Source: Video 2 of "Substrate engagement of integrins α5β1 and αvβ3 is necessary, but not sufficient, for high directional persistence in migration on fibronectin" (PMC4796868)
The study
The authors plate fibroblasts on surfaces coated with one of two extracellular matrix proteins, fibronectin (FN) or vitronectin (VN), and compare adhesion, cytoskeleton and migration, asking what the integrins α5β1 and αvβ3 do in each case.

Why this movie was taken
It is part of the comparison of adhesion composition on the two coatings. Live rat embryonic fibroblasts (REF52 line) were transiently transfected with integrin α5 fused to GFP; α5 pairs only with β1. They were filmed by TIRF microscopy, which shows fluorescence close to the glass. The display is grey-scale and appears inverted, so darker means more α5-GFP signal. Top row: a cell on glass coated with 10 µg/ml FN. Bottom row: a cell on 10 µg/ml VN. Left: whole cell; right: enlarged region (the caption says the enlargements are on the left, but in the frames they are on the right). The clock is hour:min, from 00:00 to 01:46, about 2 min per frame judging from 54 frames; 00:00 is about 1 h after seeding. Scale bars 10 µm.

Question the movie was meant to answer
How is integrin α5 distributed at the cell-substrate interface on each coating, and does this change over time?

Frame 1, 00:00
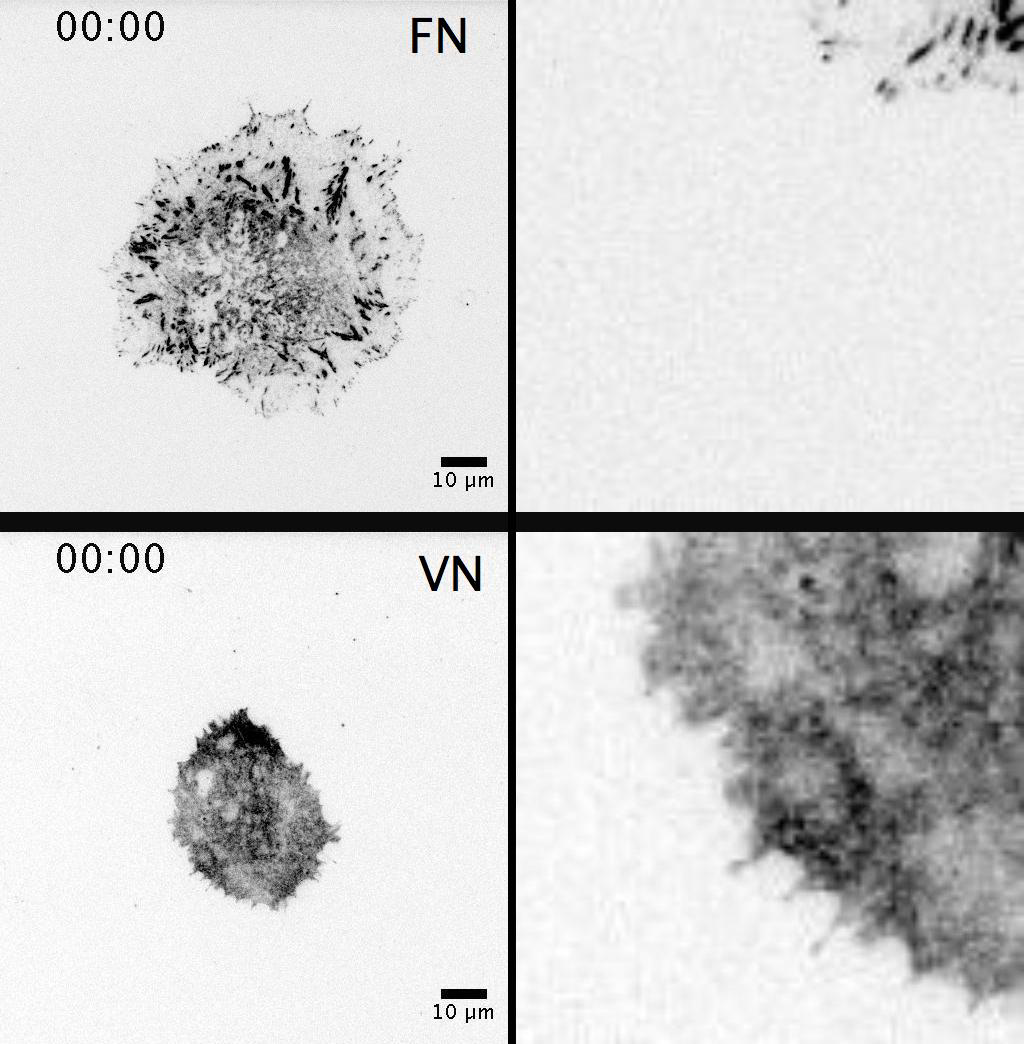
Integrin α5β1 is a transmembrane receptor that binds fibronectin's RGD and synergy sites outside the cell and couples through talin and other adaptors to actin inside. Ligand binding and actomyosin pulling normally cluster it into small nascent adhesions, some of which mature into elongated focal adhesions. Vitronectin is a poor α5β1 ligand and is mainly bound by αv integrins such as αvβ3, so the two coatings test whether α5 gathers at adhesions only where its ligand is available. Because fibroblasts also secrete fibronectin, the VN cell could eventually make that ligand itself.

About an hour after seeding, the FN cell has already engaged α5β1. It is spread to roughly 65 µm, with α5-GFP in fine dots at its margin and larger, mostly radial plaques further in, the pattern expected of adhesions maturing under tension behind a protruding edge. Shorter streaks and puncta pack the area beneath the cell centre, where α5 signal per area is about twice that of the outer 6 µm; they are probably small adhesions left from early spreading, though receptor-bearing vesicles could add to them.

The VN cell is attached but only about 40 µm across. Its α5-GFP is mottled over the ventral membrane and into short spikes at the edge, without distinct plaques, so most α5 is probably unclustered. The denser patch at one pole could be extra or folded membrane, or membrane closer to the glass, rather than adhesion.

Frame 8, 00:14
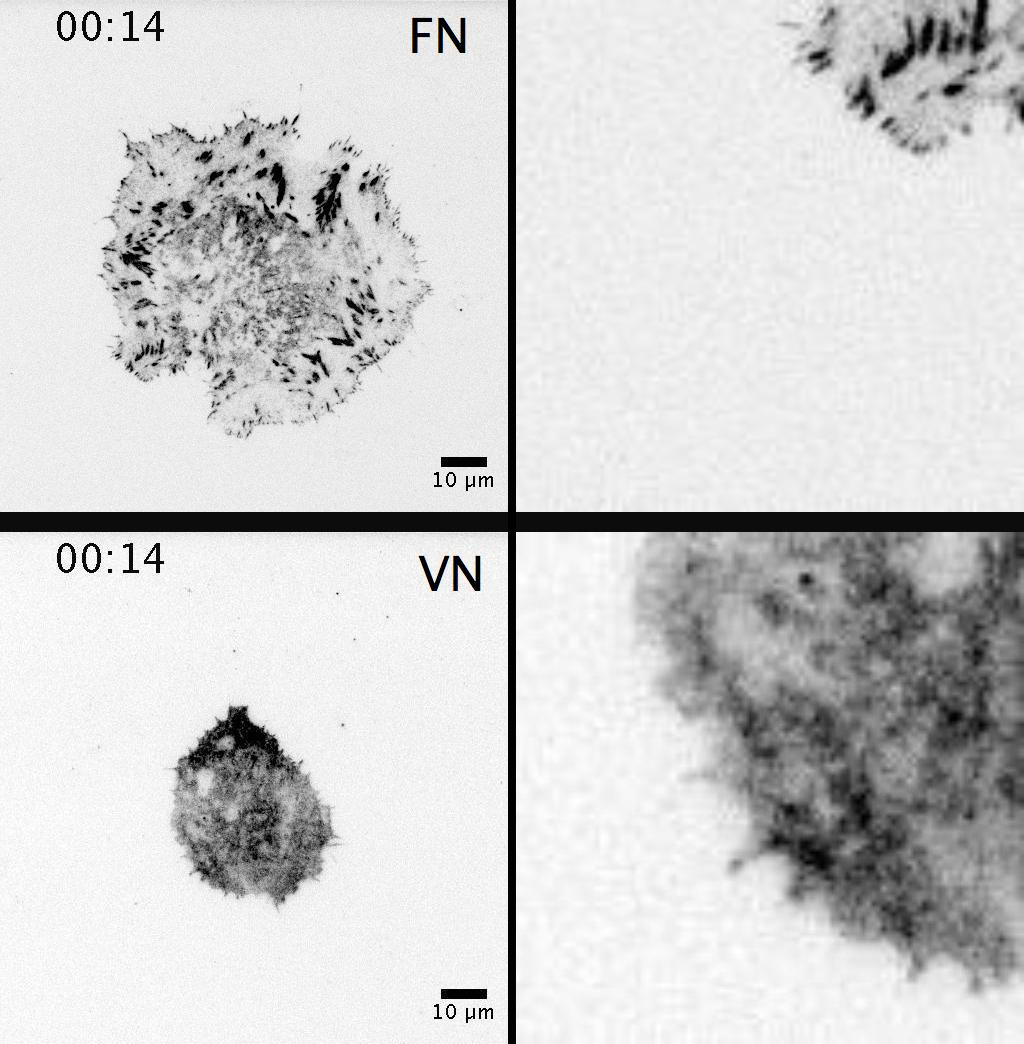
The FN cell is turning its even margin into separate protruding lobes and shifting α5β1 from its centre toward its rim. Its upper-left and lower edges advance by up to about 8 µm and its flanks by a few micrometres, while clefts open between lobes at the lower left and upper right, probably where contraction pulls back less well anchored edge. In the enlarged lobe, new α5 dots and streaks appear ahead of the earlier ones, and those behind are thicker and darker. This fits nascent adhesions forming on fresh fibronectin and recruiting more receptor as actomyosin loads them. Beneath the cell centre the crowded streaks and puncta thin out: signal there falls by about a fifth while that of the outer 6 µm rises by about a fifth. Total signal hardly changes, so bleaching does not explain it; older central adhesions are probably disassembling.

The VN cell barely spreads and still builds no α5 plaques (its 00:06 picture repeats 00:00). Most edge spikes extend and retract within minutes, but one on the enlarged flank and one at the end opposite the dense pole keep reappearing at the same place, so those sites are probably tethered. Some other receptor, probably αvβ3, must hold the cell down. The dense α5 patch at its pole has grown and drawn out into a short projection, still without plaque structure, so gathered or closely apposed membrane remains the likelier explanation.

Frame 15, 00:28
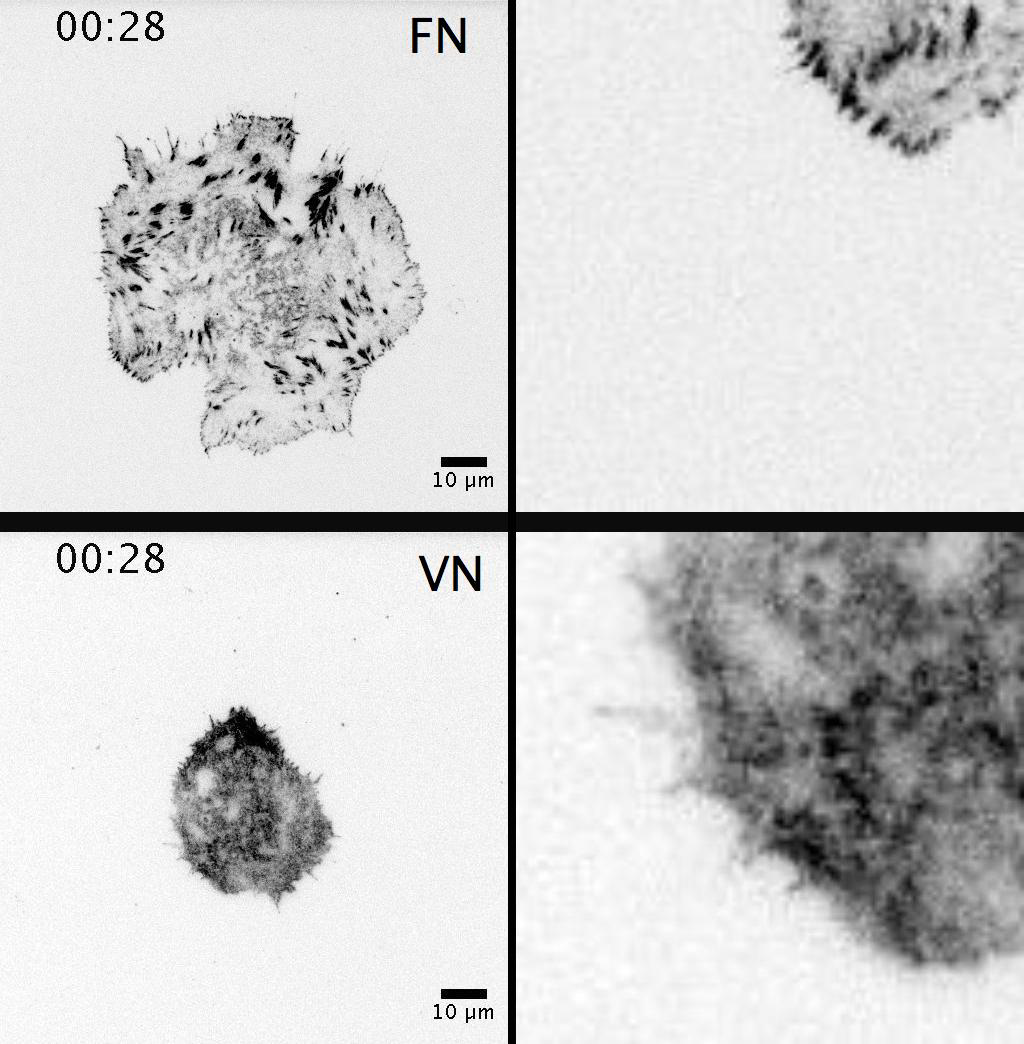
The FN cell now protrudes in some sectors and withdraws in others, with α5β1 marking where it holds on. Its lower lobe has pushed out another 3 to 4 µm and carries fine new α5 streaks, while the upper left edge has pulled in, leaving thin α5-positive strands that are probably retraction fibres still stuck to fibronectin. The enlarged lobe has nearly stopped advancing: α5 has filled in a row of short, dark plaques along its margin, while the heavy inner streaks have thinned and broken up. Receptor is therefore lost from older sites as it accumulates at the edge, probably by adhesion turnover rather than by the same plaques moving.

The VN cell keeps probing without gaining ground. Near 00:24 an α5-bearing patch appears just beyond its flank, probably a protrusion touching down while its connection arches above the TIRF layer; within minutes only thin spikes remain there. α5 stays mottled and shifting, with no plaques, so there is still no sign that secreted fibronectin is engaging it.

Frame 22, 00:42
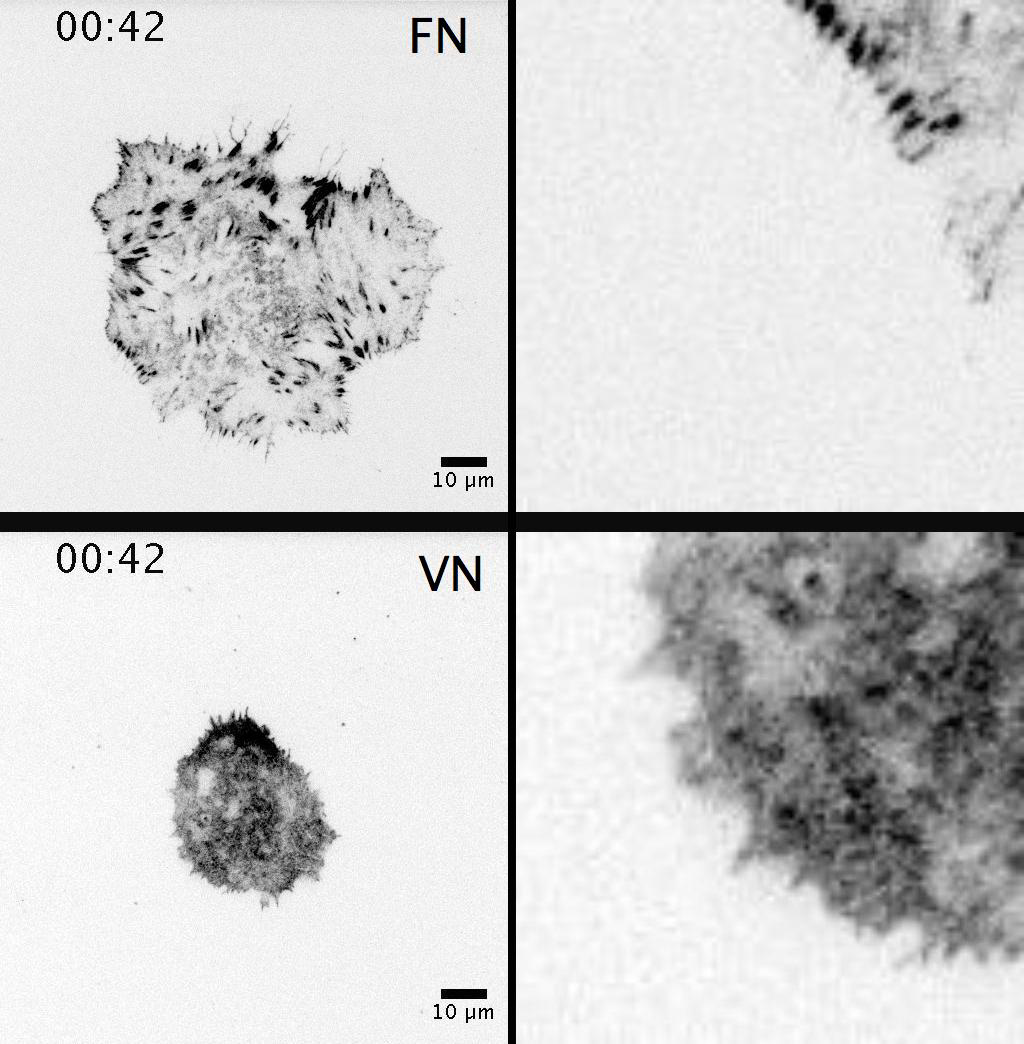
The FN cell is redistributing its spread area, and α5β1 adhesions follow the moving edge. It fills the lower-left cleft with new lamella carrying fine α5 streaks, which enter the enlarged view near 00:38 to 00:40, and pushes its right flank out by 2 to 3 µm. Meanwhile the top lobe collapses, leaving α5-positive retraction fibres, and the lower lobe draws back slightly. In the enlarged lobe the edge withdraws by about 1 to 2 µm and leaves faint strands outside, yet the marginal plaques stay compact and dark as the inner streaks fade. They have probably slid inward or been rebuilt under contractile load. The heavy plaque cluster at the upper right persists, so adhesion lifetimes vary widely within one cell. The central streaks have mostly gone: signal beneath the centre is now about 40% below its 00:00 level, and the rim holds as much per area as the centre.

The VN cell remains unpolarised by α5 adhesions. At its recurrent flank site a spike reaches about 6 µm at 00:32 and has collapsed by 00:34; a short spike is back there by 00:38. The site thus outlasts any one extension, yet no α5 plaque forms at its base. The polar projection has broadened into a spiky cap, and the ventral mottling reshuffles between frames, consistent with mobile, largely unengaged receptor.

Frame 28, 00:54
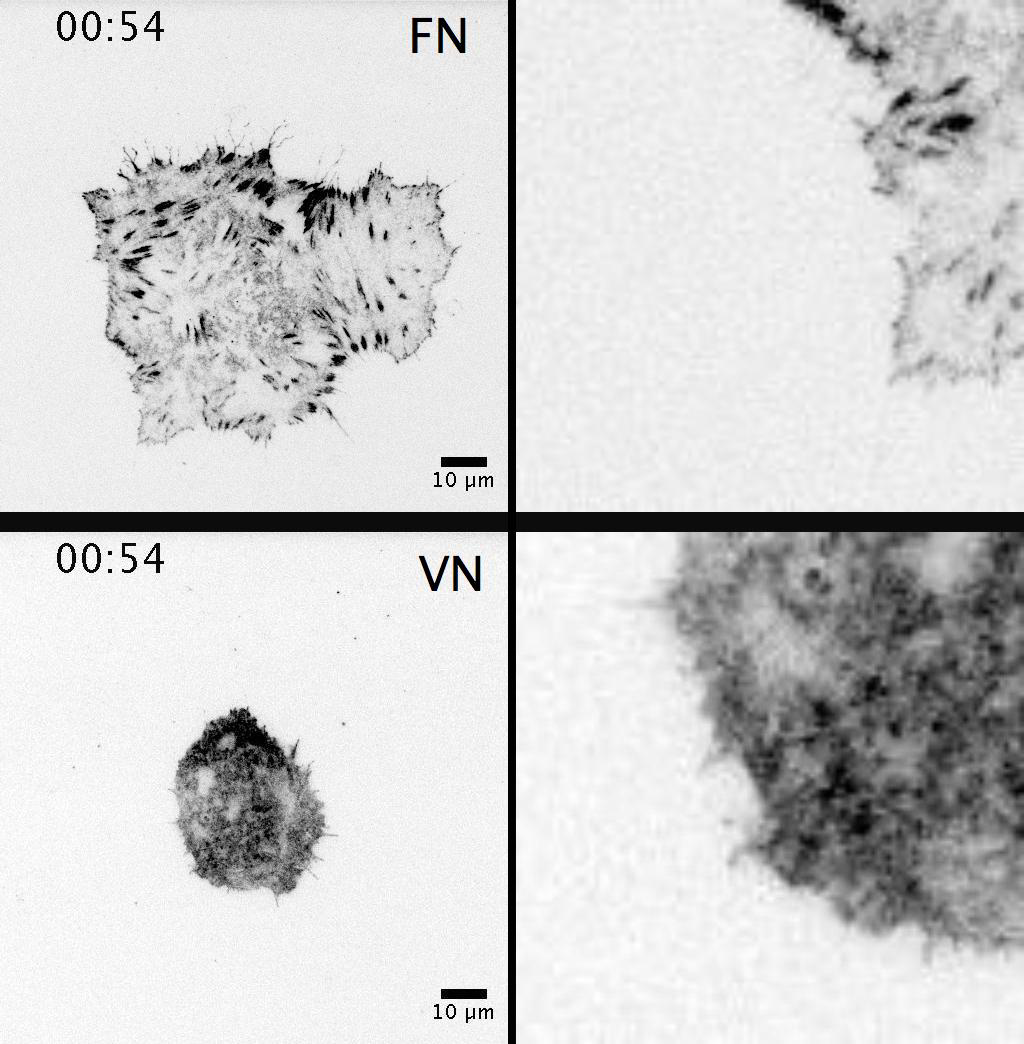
The FN cell is still trading area at one edge for area at another, and its α5β1 adhesions sort by edge behaviour. Its lower-left lobe advances about 7 µm, mostly by 00:48, then nearly stops. Only fine α5 streaks mark the new lamella at first; after the advance slows, short, denser ones appear a few micrometres behind the edge, as expected if nascent adhesions mature under myosin pull. The upper part of the right lobe surges out by up to about 8 µm, mostly between 00:46 and 00:50, and squares off, again carrying only fine α5 marks at its new edge. Just above the lower-left lobe, marginal plaques crowd into a nearly continuous band as their edge draws in. The top and lower-right edges retract further, leaving α5-positive fibres. Heavy plaques persist along the concave upper edge, where tension is probably concentrated.

The VN cell tapers toward its α5-dense pole but gains no area. One spike present at 00:48 is gone by 00:50, whereas the recurrent flank spike lengthens at 00:52 and shortens to a stub by 00:54 without leaving its place. Pale patches stay put amid shifting mottling, probably where ventral membrane is lifted from the glass. Still no α5 plaques form, nearly two hours after seeding.

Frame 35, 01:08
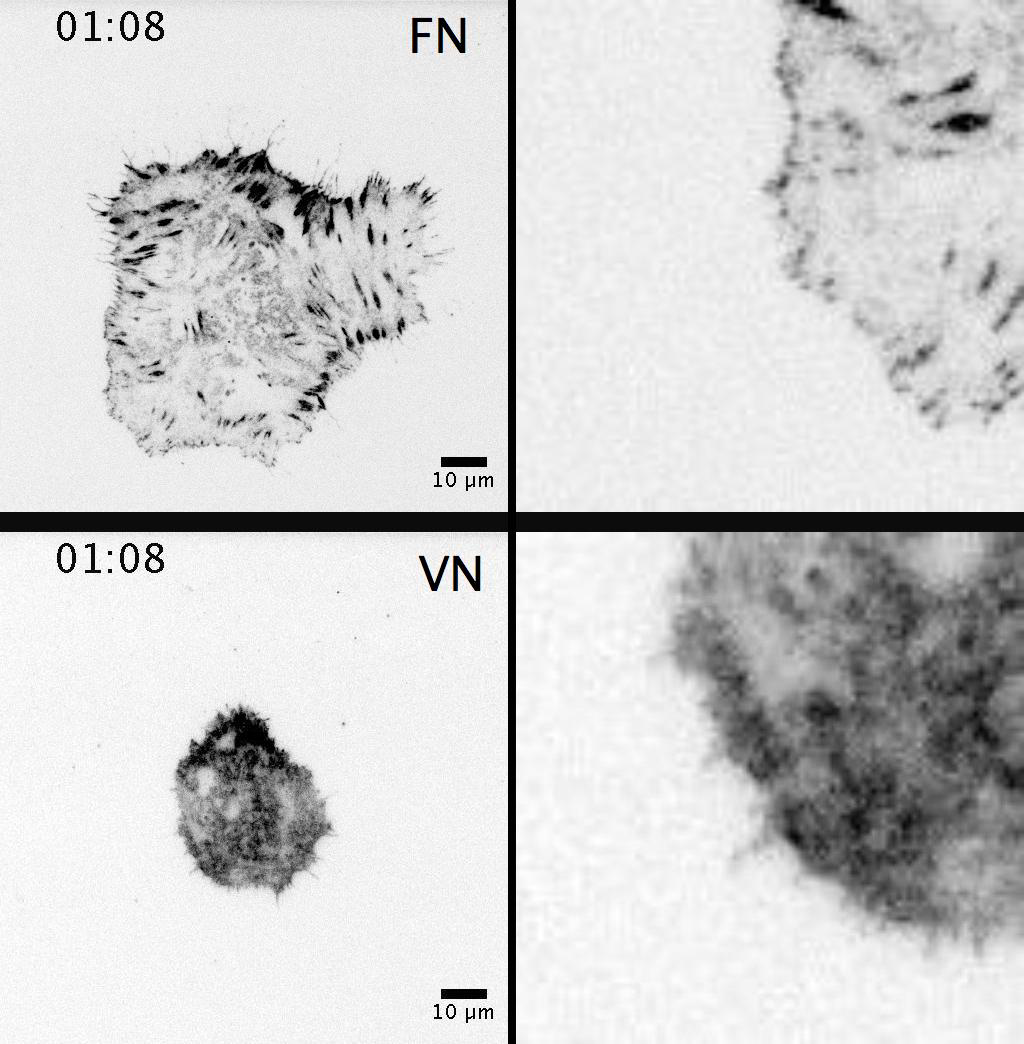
The FN cell protrudes again where its edge had been held in, and α5β1 adhesions are rebuilt there. The concave margin beside the lower-left lobe advances by up to about 7 µm, mostly between 00:58 and 01:04, then stalls with a row of α5 dots along its new edge. As the edge moves past it, much of the dense band of marginal plaques breaks up, probably as local load falls and adhesions turn over. The large plaque just behind stays in place, so the lamella extends past anchored receptor rather than carrying it along. From about 01:00 the lower edge also advances by up to about 5 µm while the upper-left edge and right lobe retract by several micrometres, so gain and loss begin to fall on opposite sides of the cell. The retreating sides keep α5-positive fibres and strong elongated plaques oriented toward the withdrawing edges, as expected under contractile pull.

The VN cell keeps probing without gaining area: at the recurrent flank site a branched α5-bearing spike seen at 01:04 has shrunk to a short stub by 01:06. More than two hours after seeding, mottled α5 still forms no plaques, so any secreted fibronectin is not yet engaging it visibly.

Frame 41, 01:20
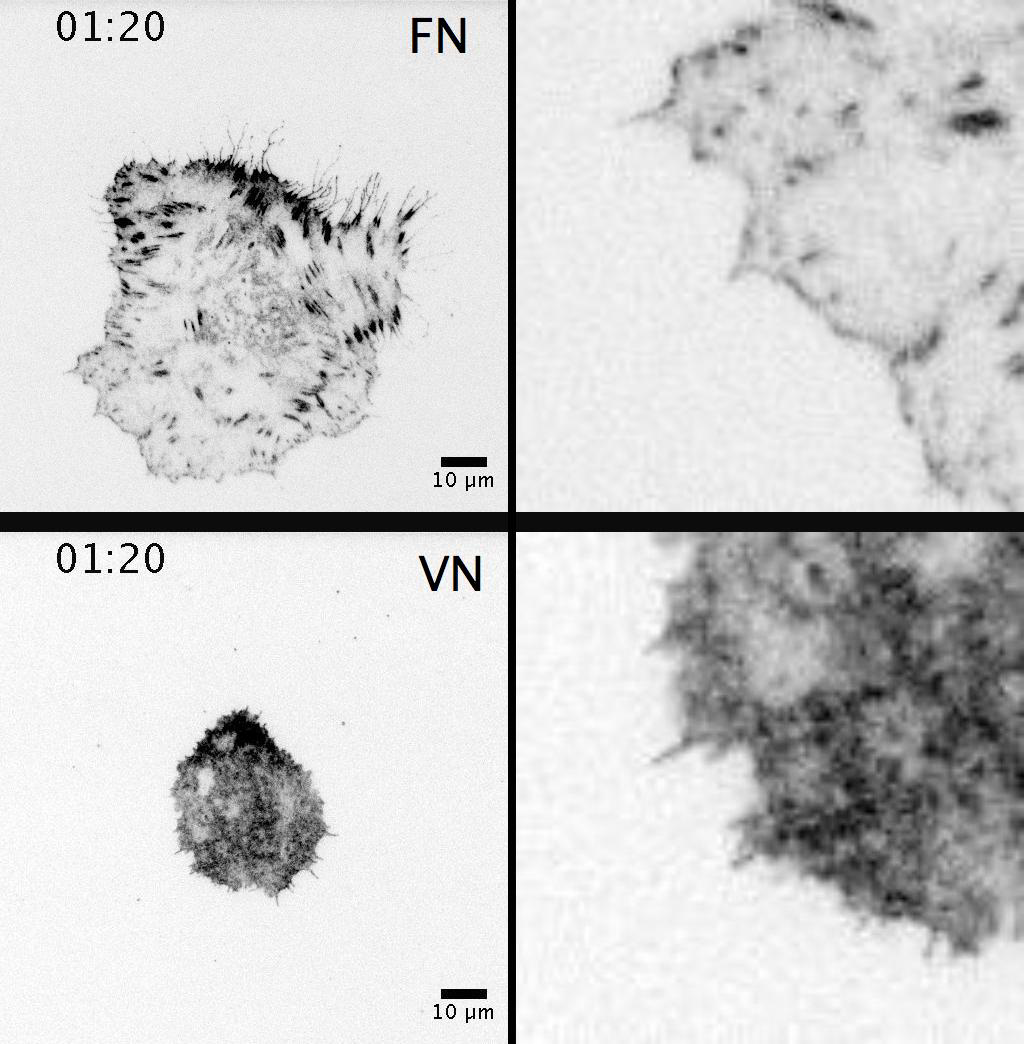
The FN cell is consolidating a front and a rear, with α5β1 adhesions differing between them. Its lower half fans out: the lower-left lobe pushes out about 8 µm, and new lamella extends past the former lower-right plaques, which thin but stay behind as the edge passes. This front carries mostly fine dots and streaks, as expected of young, lightly loaded adhesions. Its edge bows inward between α5-bearing points, probably where contractile tension spans the better-anchored sites. The upper edge and right lobe retreat by up to about 8 µm, leaving long α5-positive fibres and a dense plaque band, so detachment there lags behind contraction.

The VN cell barely changes its spread area. Some spikes still come and go, but the one on the enlarged flank and the one at the end opposite the dense pole hold their places throughout these 12 minutes. They probably have local anchorage, yet no α5 plaque forms at their bases. The sharper mottling after 01:08 is partly focus.

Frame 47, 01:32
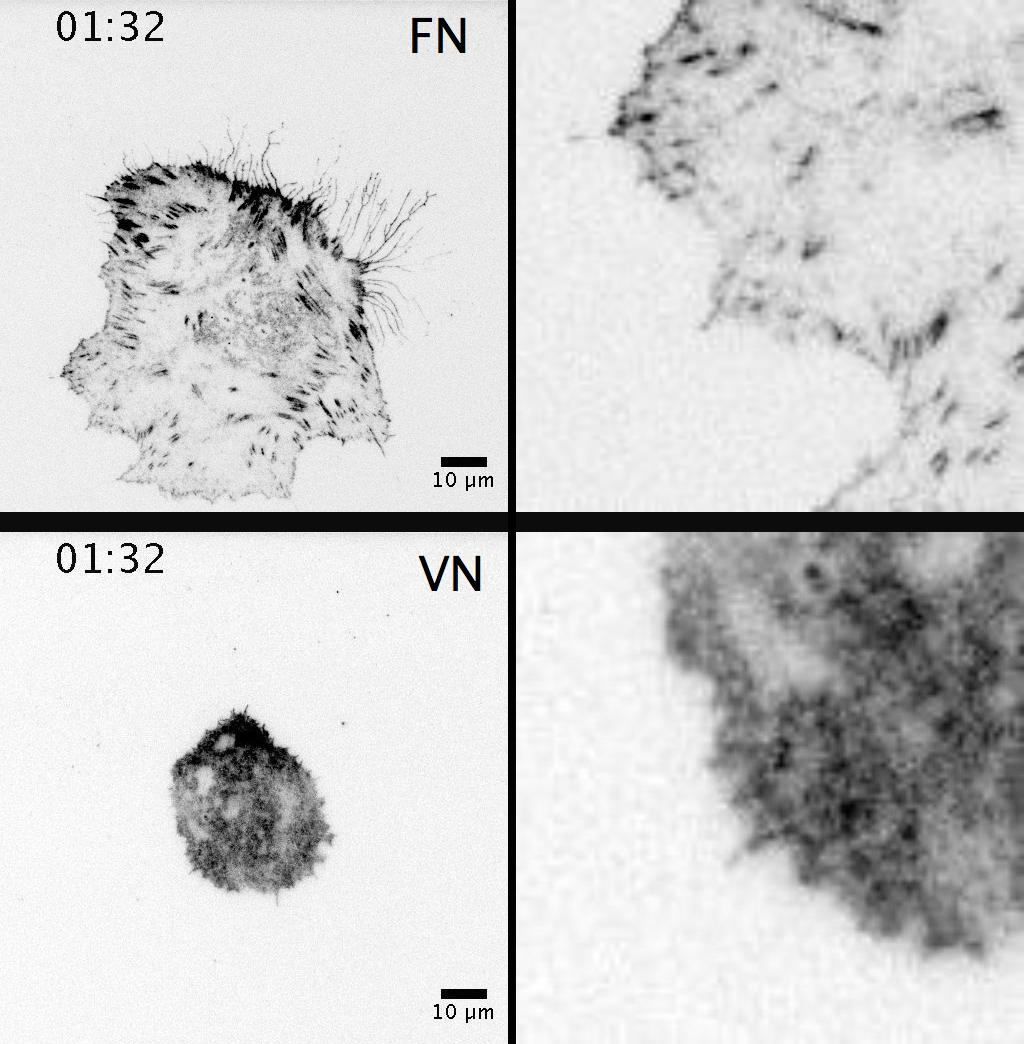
The FN cell's rear collapses further while its front extends: the right lobe withdraws by up to about 11 µm, mostly after 01:24, and the lower edges advance by about 5 to 7 µm. The retracting side leaves a brush of long α5-positive fibres, so membrane stays tethered to fibronectin after the cell body pulls away, and its remaining plaques now line the new, steeper margin. A cleft deepens between the lower lobes mainly because both flanks advance while its apex stays put. There α5 builds several parallel streaks beside an existing plaque, as expected where tension along a concave edge concentrates. The left lobe slows and gains radial streaks, while the long-lived plaque behind it thins and splits, so even stable adhesions eventually turn over.

The VN cell neither spreads nor builds plaques. A spike higher on the enlarged flank, prominent at 01:20, shortens and is gone by 01:26, but the recurrent one below it and the one at the far end from the dense pole keep their sites throughout. Anchorage at these points is probably real but small, and α5 still does not consolidate there.

